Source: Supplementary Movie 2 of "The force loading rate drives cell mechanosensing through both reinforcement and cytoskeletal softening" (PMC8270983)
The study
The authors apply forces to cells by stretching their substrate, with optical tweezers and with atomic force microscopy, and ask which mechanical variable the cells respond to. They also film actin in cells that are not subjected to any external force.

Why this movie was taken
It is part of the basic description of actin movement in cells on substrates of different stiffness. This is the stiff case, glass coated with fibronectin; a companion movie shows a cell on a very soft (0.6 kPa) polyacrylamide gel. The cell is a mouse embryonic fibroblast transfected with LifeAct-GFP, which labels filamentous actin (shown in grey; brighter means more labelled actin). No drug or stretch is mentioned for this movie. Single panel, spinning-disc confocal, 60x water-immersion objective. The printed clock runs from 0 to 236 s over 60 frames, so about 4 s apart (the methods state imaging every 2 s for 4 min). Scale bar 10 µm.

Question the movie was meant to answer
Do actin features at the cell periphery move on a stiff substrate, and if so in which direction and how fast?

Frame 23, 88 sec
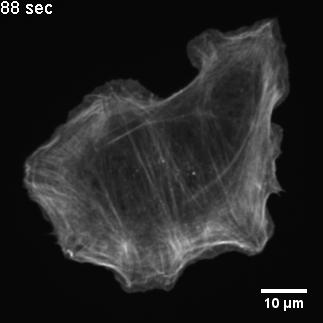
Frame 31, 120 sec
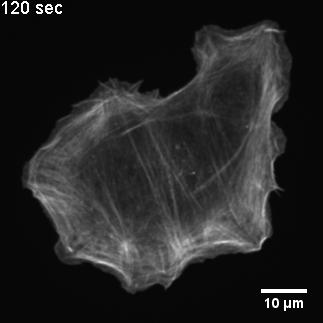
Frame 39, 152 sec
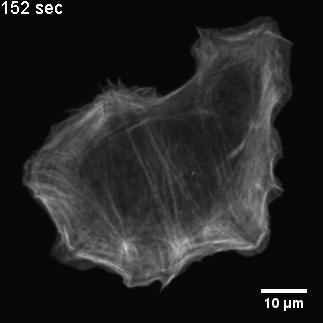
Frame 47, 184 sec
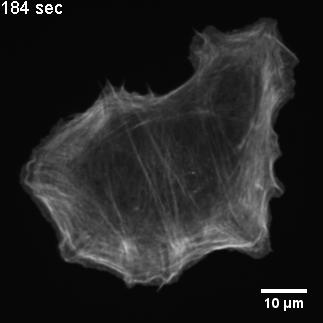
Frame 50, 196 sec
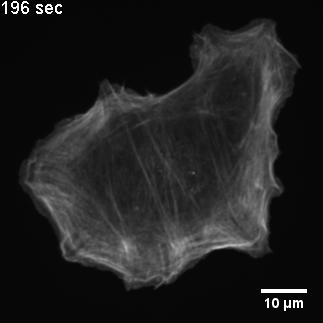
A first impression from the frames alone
A curved interior bundle releases, speeds up, thickens and bends at its free end, then stops, without any applied force. Seen: the inner end rests beside a crossing stress fibre until about 112-120 s. It then runs back along the bundle's own path, fastest at about 132-152 s, and by 160-168 s it is a short, thick stub with a bent tip that fades into the flank. Established: a severed stress fibre modelled as a viscoelastic cable recoils fastest at first. Inference: the slow start suggests anchors or crosslinks to the crossed fibres giving way in turn, or myosin-driven shortening. The bent tip suggests compression or loss of tension near the end of the run. Spontaneous release on rigid glass would be an internally generated, fast force drop, relevant to a study of how cells sense loading rate.

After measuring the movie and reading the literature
Actin bundle lets go, packs together and dissolves
In one unstretched fibroblast on glass, two interior actin bundles each lost their inner end, shortened by roughly 8 to 15 micrometres while their actin packed more densely, and then faded; only one of the two sped up on the way.

What could not be tested comes first. This file has one actin label, one plane, no drug and no force readout, so the motor, the cause of release and any drop in tension are untested. Two checks went against the first version of the argument: actin signal is not strictly conserved, and only one of two bundles accelerates.

The movie was taken to measure actin flow at the edge of a fibroblast on glass. In the interior, a curved bundle (A) running from the right flank across the central stress fibres loses its inner end at about 116-120 s. The end runs back along the bundle's own path for about 14 µm: about 0.2 µm/s at first, 0.44 µm/s between 136 and 156 s, then a creep. All eight tracker settings agree. The edge flows the paper plots for glass average about 65 nm/s.

A second bundle (B), missed by the first reader, retracts 8-9 µm at the upper left, leaves a small remnant at its old end, brightens and fades. So release, packing and fading are seen in two of two bundles, in one cell. The speed course differs. A's tip is not fitted by an exponential recoil even with a free start time, in four of four settings; B's tip is, in four of four.

Density in A rises about 2.5-fold near the outer anchor before the tip arrives, so the bundle shortens by packing. Between frames 29 and 37 the visible length halves while signal falls by 1-40% depending on method. Some loss, or sliding into the flank, is therefore likely even in the fast phase. Later the nearly still stub loses most of its signal. A global dimming at frames 46-50 exaggerates this by eye, but the loss survives correction.

Best reading: one attachment is lost, the bundle shortens toward the other, then the slack bundle disassembles. Whether myosin or stored tension drives it is open. Stepwise release from crossed fibres is possible for A but unsupported: no consistent pauses, no detected fibre movement, 4 s sampling. The outer knot barely moves.

The paper does not report it in the text and figures examined. It belongs to a known kind: spontaneous catastrophic breaks with rapid, permanent retraction in unperturbed fibroblasts (PMC3749209), and disassembly of untensioned fibres (PMC4714978). What remains is one accelerating run. Deciding it needs many spontaneous releases filmed faster in z-stacks, with myosin, zyxin and paxillin labels, and partial blebbistatin.

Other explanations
1. Passive viscoelastic recoil after a break (0.2 as sole cause for both; about 0.5 for B). For: B fits a delayed exponential, tau about 60 s, 4 of 4 settings. Against: A does not, 4 of 4 settings, even with a free start time.
2. Depolymerisation from the free end (0.1 alone in the fast phase). For: 20-40% signal loss by frame 37 in most versions. Against: loss smaller than length loss in every version, and density rising ahead of the tip. Disassembly is the likely cause of the late fading.
3. Tilting or peeling out of the optical section (0.1). For: no z-stack; would also explain part of the signal loss. Against: signal gathers in the stub and the tip stays sharp.
4. Drift, focus or splice (<0.02): central features and knot are stable.
5. Pulling by flow of the flank (0.05): flank shifts about 0.1 µm in the fast phase against about 12 µm of tip travel.
6. Sequential failure of crosslinks to crossed fibres, the first reader's idea (0.25, A only). For: A's end sits at a crossing until frames 30-31; B slows near a crossing at 12-13 µm. Against: no consistent pauses at crossings, and no shift of a crossed fibre of 1 px or more in readable rows (several rows were obscured). 4 s sampling cannot settle it.

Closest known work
Nearest, PMC3749209 (passages read): live mouse fibroblasts with Lifeact, spinning disc, unperturbed on fibronectin glass. Stress fibres strain spontaneously; when repair fails, a 'catastrophic break' gives rapid, permanent retraction of both ends; the paper also cites earlier work in which a strain event lowers force at the linked adhesion. Same: spontaneous failure and rapid retraction in the same kind of cell and setting. Different: there a thinning site inside the fibre and two ends; here one visible retracting end and no seen thinning site. Left as new in the passages read: the tip's speed course (1 of 2 accelerating), packing ahead of the tip, and fading of the stub.
PMC4714978 (passages read): fibres without tension are disassembled by ADF/cofilin; laser-cut ventral fibres retract and adhesion force falls by about 27%. Same: slack then loss. Different: cut or drug, not spontaneous.
PMC4559901 (passages read): laser-cut fibres fitted with a Kelvin-Voigt exponential; motor friction and pinning along the length discussed; fibres still retracting at 80 s excluded as depolymerising. Same: retraction at similar sampling. Different: cut; decelerating model, which B resembles and A does not.
PMC7877910 (passages read): transient cortical bundles can collapse back into the cortex; a fibre disassembles and its adhesion is reused. Different: no tip track.
PMC11118565 (search opening only): zyxin in fibre repair.
Older papers on stress-fibre contraction and disassembly in living fibroblasts are recalled, not opened; title-like searches did not return them, so they remain leads that may already describe this.

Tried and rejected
Threshold tip trackers failed at crossings; replaced by a monotone step fit with nulls, rechecked over 8 settings. First path for B missed it, redrawn.
Withdrawn after rechecking: 'signal is conserved for the first ~7 µm'. It held in checks but not in 13 or 37. For B, raw signal falls steadily from the start (raw), while the narrow side-subtracted version holds until about frame 25; not decisive.
Also against the reading: B prefers a sigmoid to an immediate exponential, which looked like acceleration, but a free start time removes it. Some cross-section fits at 11.5-12.3 µm in A hit their width bound after the tip passed and are not used.
Not found: pauses at each crossing; movement of the knot or a crossed fibre on release; a like event in Movie 1.

